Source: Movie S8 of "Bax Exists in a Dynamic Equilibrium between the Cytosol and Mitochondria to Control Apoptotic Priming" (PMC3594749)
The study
The authors use live spinning-disk confocal imaging, with photobleaching and photoactivation, to study how the proapoptotic protein Bax is distributed between cytosol and mitochondria, and whether adhesion-dependent survival signalling affects this.

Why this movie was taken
Detached cells could not be filmed, so loss of adhesion signalling was mimicked in adherent, spread cells with a small-molecule inhibitor of focal adhesion kinase (FAK). The cells are mouse mammary epithelial cells (FSK-7) stably expressing GFP-Bax, the only marker (shown in grey). Left panel: untreated (the figure legend says DMSO). Right panel: FAK inhibitor 14. This is FLIP (fluorescence loss in photobleaching): two regions overlapping cytosol and nucleus are bleached at 488 nm to remove mobile cytosolic GFP-Bax, and GFP remaining outside them is followed. The bleached regions are not marked in the frames. Per the methods, images are 30 s apart; FLIP was followed for about 10 min. No clock or scale bar is printed. The first frame is probably before bleaching, but this is not stated.

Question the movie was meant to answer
After bleaching, how does the remaining GFP-Bax signal behave over time in cells with and without FAK inhibitor?

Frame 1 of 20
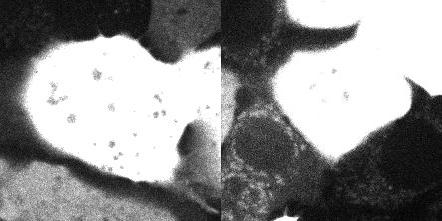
These mammary epithelial cells carry GFP-Bax, a proapoptotic protein that, when activated, oligomerises in the mitochondrial outer membrane and permeabilises it. Work in other healthy cells shows that Bax is not simply parked in the cytosol: it moves to mitochondria and is returned to the cytosol, a return that depends on prosurvival Bcl-2 proteins there [PMC5020405]. Adhesion signalling through FAK may tune that exchange. Bleaching soluble GFP-Bax should drain the freely diffusing pool and expose Bax held on mitochondria; the way this remnant then fades reports how readily Bax leaves them, in the control cell and with FAK inhibited.

Both main cells are still full of GFP-Bax and remain spread against their neighbours, with no blebbing or shrinkage, so this is probably the pre-bleach state. Their signal is clipped at maximum, so a mitochondrial pool could be present but hidden, and nucleus and cytosol cannot be told apart. The small dim patches inside them are places that hold less GFP-Bax, perhaps nucleoli or vesicles. Expression varies widely between cells. Beside the inhibitor-treated cell, dim neighbours show granular signal around darker nuclei. This may be mitochondrial Bax, but in the dimmest one the nucleus is about as dark as the background, so it carries little soluble GFP-Bax and autofluorescence is a serious alternative. No difference due to FAK inhibition can be judged yet.

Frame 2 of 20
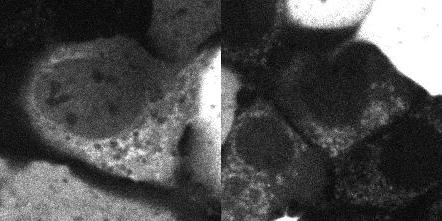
The first bleaching has removed most of the mobile GFP-Bax from both cells, and a slower pool now stands out around the nucleus. The nuclei darken because GFP-Bax there is soluble and was partly bleached directly. The granular signal left in the cytoplasm is probably Bax bound to mitochondria, though no mitochondrial marker confirms this. Neighbouring cells keep most of their signal, so the large loss is confined to the bleached cells and GFP-Bax does not visibly drain between cells. Some neighbours do dim: the nucleus of the dim cell adjoining the treated one loses about a third, and less farther away, probably because glow from the bright cell has gone, although slight unintended bleaching is possible.

Depletion differs: the control cell keeps diffuse signal in its nucleus and cytosol, while the inhibitor-treated cell falls nearly to the level of its dim neighbours, leaving perinuclear clusters. Unknown starting levels, hidden by clipping, and bleaching efficiency could explain that, so it says nothing yet about FAK. The earlier dim patches now separate into nuclear ones, probably nucleoli, and round cytoplasmic ones, probably vesicles or lipid droplets, most obvious in the control.

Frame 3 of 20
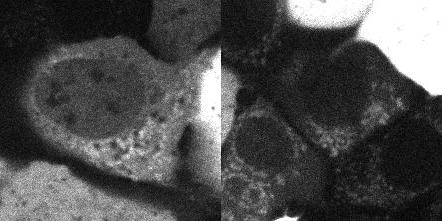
In the control cell, soluble GFP-Bax has spread back through much of the cytosol. The dim cytoplasm above and beside the nucleus, evidently close to a bleached zone, brightens by 40-50%, while the cytoplasm farther away fades, as expected if diffusion is refilling that zone. The nucleus stays darker and now has a clear outline. GFP-Bax therefore moves through the cytosol within tens of seconds but crosses the nuclear envelope more slowly, probably because the fusion, at nearly 50 kDa, lies in the 40-60 kDa range often given as the effective limit for passive passage through nuclear pores [PMC9437005]. The granular, presumably mitochondrial, pool around the vesicles is still prominent, but it has already lost about a tenth of its signal and stands out a little less.

The inhibitor-treated cell has only a small soluble pool to redistribute. Its perinuclear clusters persist with little obvious loss, but one interval is too short to measure release. Part of the control's fading is cytosolic redistribution, so it cannot yet be read as faster Bax dissociation.

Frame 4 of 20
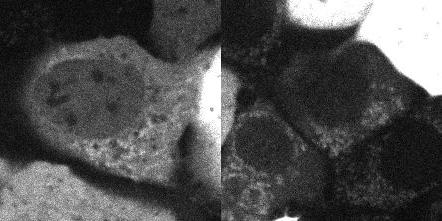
GFP-Bax continues to even out within the cytosol of the control cell, with no net loss from the cell over this interval. The cytoplasm above and beside the nucleus gains a further 15-20% and now nearly matches the cytosol around it, while the nucleus rises only slightly and stays darker, in keeping with slow exchange across its envelope. The granular, presumably mitochondrial, pool below the nucleus loses about a fifth of its contrast against this diffuse signal. Bax leaving mitochondria would do this, and soluble GFP-Bax still flowing out of this brighter zone would add to it. Movement of the vesicles there could also contribute.

In the inhibitor-treated cell, a faint diffuse signal gains strength around and inside the nucleus, whose outline is now easier to see. A little mobile GFP-Bax is therefore present, either spreading from unbleached cytoplasm or coming off mitochondria. The perinuclear clusters stay in place, but their excess over the cytosol falls by about a fifth, partly because that cytosol has brightened. Both cells thus show an early loss of contrast, and it does not yet separate them.

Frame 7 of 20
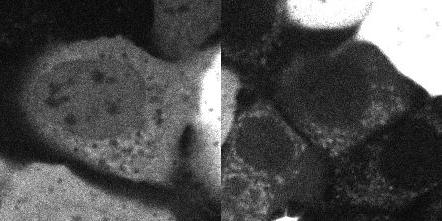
The control cell is moving bound GFP-Bax into its soluble pool. Over about 90 s the granular, presumably mitochondrial, signal below the nucleus loses a further fifth of its contrast, while the cytosol holds steady and the nucleus brightens by about a tenth. The signal of the cell as a whole does not fall, so GFP-Bax is being redistributed, not destroyed by continued bleaching. The neighbouring unbleached cell shows no comparable dimming. Bax leaving the mitochondria is the likely cause, with bleached Bax from the cytosol able to take its place. The vesicles keep moving, so some focal drift remains possible. The nucleus contrasts less with the cytosol, consistent with slow equilibration through nuclear pores.

In the inhibitor-treated cell, the perinuclear clusters stay in place and remain distinct, but they too lose about a sixth of their excess over the cytosol while the granules of unbleached neighbours hold steady. Some Bax is probably leaving here as well. The proportional decline is only slightly smaller than in the control, so slower release with FAK inhibited is not yet demonstrated.

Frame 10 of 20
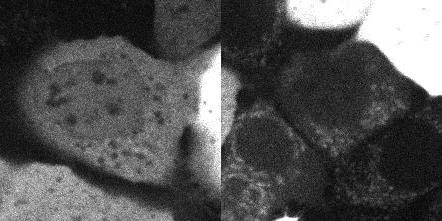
The control cell continues to shed its bound GFP-Bax. Over this further 90 s, the granular, presumably mitochondrial, pool below the nucleus loses another fifth of its contrast, leaving only a faint remnant between the vesicles. The vesicles still stand out crisply, so defocus is an unlikely sole cause, and the neighbouring unbleached cell again keeps its signal. Dissociation from mitochondria, with released Bax mixing into the partly bleached cytosol, remains the best reading. Nucleus and cytosol have also converged, so the nuclear outline is now faint, as slow exchange across the envelope would produce.

In the inhibitor-treated cell, the perinuclear clusters stay in place and recognisable, and they again lose roughly a tenth of their excess over the cytosol. Granules in the unbleached neighbours keep their contrast, so a slow loss of bound Bax is more likely than a focus change. The loss is smaller than in the control, and a larger share of the clusters remains, which would fit a longer-lived bound pool when FAK is inhibited. The cell shows no blebbing or shrinkage, so nothing indicates that the retained Bax has triggered apoptosis.

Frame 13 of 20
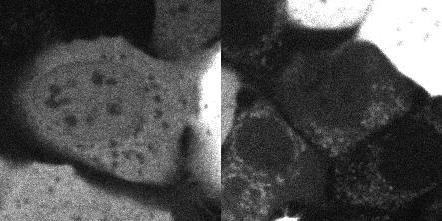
Bax exchange in the control cell has nearly run its course. The contrast of the granular pool slips a little further early in this 90 s and then holds, with only a faint granular remnant between the vesicles below the nucleus. The fall has slowed, as expected when most bound GFP-Bax has already mixed with the soluble pool. Nucleus and cytosol now have almost equal signal, separated mainly by a thin darker rim, probably the nuclear envelope and adjacent membranes that exclude soluble GFP-Bax. The vesicles keep moving, so the cell remains active.

In the inhibitor-treated cell, the perinuclear clusters persist in place and change little, with at most a slight further loss. Their decline has slowed as well, but at a level where they are still plainly distinct. This is what a larger, slowly exchanging bound pool under FAK inhibition would look like. However, a neighbour whose nucleus is as dark as the background shows granules too, so part of what persists may be autofluorescence that could never exchange.

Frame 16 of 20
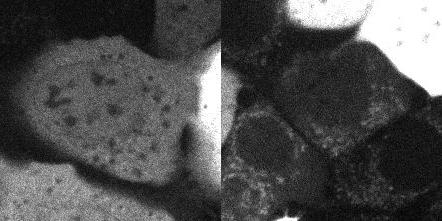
The control cell has settled close to a steady state. The faint granular remnant between the vesicles below the nucleus is hard to pick out in places as the vesicles rearrange, but over this 90 s its contrast falls little if at all, so most bound GFP-Bax had already mixed with the soluble pool. The nucleus still gains slightly relative to an unbleached neighbour, and its signal is now level with the cytosol. That fits soluble GFP-Bax still entering slowly through nuclear pores after cytosolic mixing is over.

In the inhibitor-treated cell, the perinuclear clusters persist beside and below the nucleus, with only a slight loss. Their fine pattern shifts and looks more thread-like in places, probably because mitochondria move or pass through the focal plane, so the bound signal appears to travel with them and not to disperse. Granules in the unbleached neighbours keep their contrast, so focus has not changed much. The treated cell retains a larger share of its granular signal than the control, with no visible sign of apoptosis, though autofluorescence could account for part of it.

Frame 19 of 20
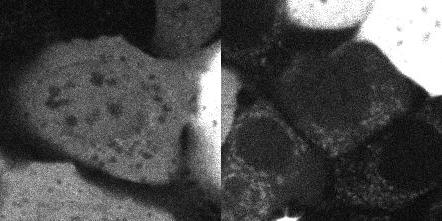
The control cell still holds a little granular, presumably mitochondrial, GFP-Bax. It is easier to see between the rearranged vesicles below the nucleus in the last two frames, but its overall contrast has stayed near the same low level through this interval. Bax release should not restore a bound pool, and rebinding from a partly bleached cytosol would add little contrast, so mitochondria have more probably moved into the focal plane. The remnant is far weaker than the pool exposed early on. Nucleus and cytosol stay nearly equal, so soluble Bax is close to balance across the envelope.

In the inhibitor-treated cell, the perinuclear clusters remain in place, slightly softer at the end, as are granules in unbleached neighbours, so this is not clear release. A larger share of the granular signal still persists with FAK inhibited, but by now its excess over the cytosol is similar to that of the granules in the neighbour with a background-dark nucleus. Autofluorescence could therefore supply much of it. Neither cell shrinks or blebs.

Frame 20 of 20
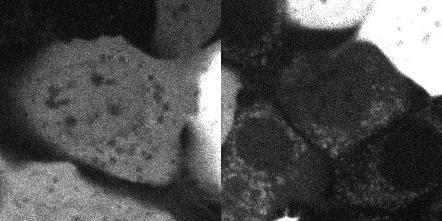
Neither cell changes its Bax distribution measurably over this last 30 s, so both are near the end states reached earlier. In the control cell, the faint granular remnant between the vesicles below the nucleus is again harder to pick out in places. It has varied between recent frames as the vesicles shift, so this is probably movement through the focal plane, not a burst of release. Most of its bound GFP-Bax has mixed with soluble Bax, now almost level between nucleus and cytosol.

In the inhibitor-treated cell, the perinuclear clusters remain beside and below the nucleus, about as distinct as 30 s before. Since 1 min they have lost roughly half of their excess over the cytosol, mostly in the first few minutes, so some bound Bax was probably released here too. What separates the cells is how much granular signal is left, more clearly than how fast it fell. That fits Bax exchanging readily in the control and a larger share dwelling on mitochondria when FAK is inhibited, without visible apoptosis. One cell per condition, unequal soluble signal and possible autofluorescence keep that tentative.

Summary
Bax in these living mammary epithelial cells exchanges between a mobile soluble pool and a bound, presumably mitochondrial pool. Bleaching part of the soluble GFP-Bax lets the bound molecules be followed as they mix back. Assuming frame 1 is time zero, most signal is gone by 30 s, exposing granular perinuclear Bax. By 1.5 min the control's cytosolic GFP-Bax has largely evened out while its nucleus remains darker. The control's granular pool fades from the first frames after bleaching, with a half-time of about 1.7 min, and levels off after about 5 min at a faint remnant that varies as organelles move. Its nucleus reaches balance with the cytosol by about 6 min.

In the FAK-inhibited cell, perinuclear clusters stay recognisable to 9.5 min. They nevertheless lose about half of their excess over the cytosol after 1 min, mostly by 5 min, while granules in unbleached neighbours lose much less. Some bound Bax was therefore probably released. Neither cell shrinks or blebs, so nothing visible indicates apoptosis.

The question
The movie answers partly. Remaining granular GFP-Bax loses most of its contrast in the control (frames 3, 10 and 16), but stays as partly faded perinuclear clusters when FAK is inhibited (frames 3, 10 and 20). The cells differ in how much remains. The falling part has a similar half-time in both, about 2 min in the treated cell with a wide uncertainty, so a slower rate is not shown here. The result fits mostly exchangeable mitochondrial Bax in the control and a larger long-lived fraction without FAK signalling.

The limits are serious. The control's total signal stays steady after frame 2, so little further depletion occurs, and its brighter soluble pool hides granules that the darker treated cell would reveal. A neighbour whose nucleus is as dark as the background has granules with an excess similar to that left in the treated cell, so autofluorescence could supply much of that remainder. Clipped starting levels, focus and one main cell per condition add to this. Background-corrected curves from many cells are needed.

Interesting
Soluble GFP-Bax enters the control nucleus with a half-time of about 3 min, while cytosolic mixing is largely complete about 1 min after bleaching. The treated nucleus also gains on its cytosol but stays slightly darker, perhaps because out-of-focus granules brighten that cytosol. I am fairly confident; slow passage through pores is the likely cause. Bleaching only the nucleus, with free GFP and a similarly sized inert fusion for comparison, would test it.

Dim, unbleached neighbours beside the treated cell show granules that are prominent over their diffuse signal. Mitochondrial binding sites may saturate, leaving excess Bax soluble in brighter cells, which would confound comparisons. My confidence is low, because the dimmest of these cells has almost no soluble signal, which points to autofluorescence. Non-expressing cells, a mitochondrial marker and bound fraction plotted against expression would decide.

The control's outer edge, away from its bright neighbour, softens and reaches slightly outward between frames 3 and 20, while the treated cell's borders barely move. FAK inhibition might suppress edge movement, but crowding, focal drift or soluble GFP-Bax refilling a thin edge could explain this. My confidence is low; membrane-labelled z-stacks of matched cells would test it.

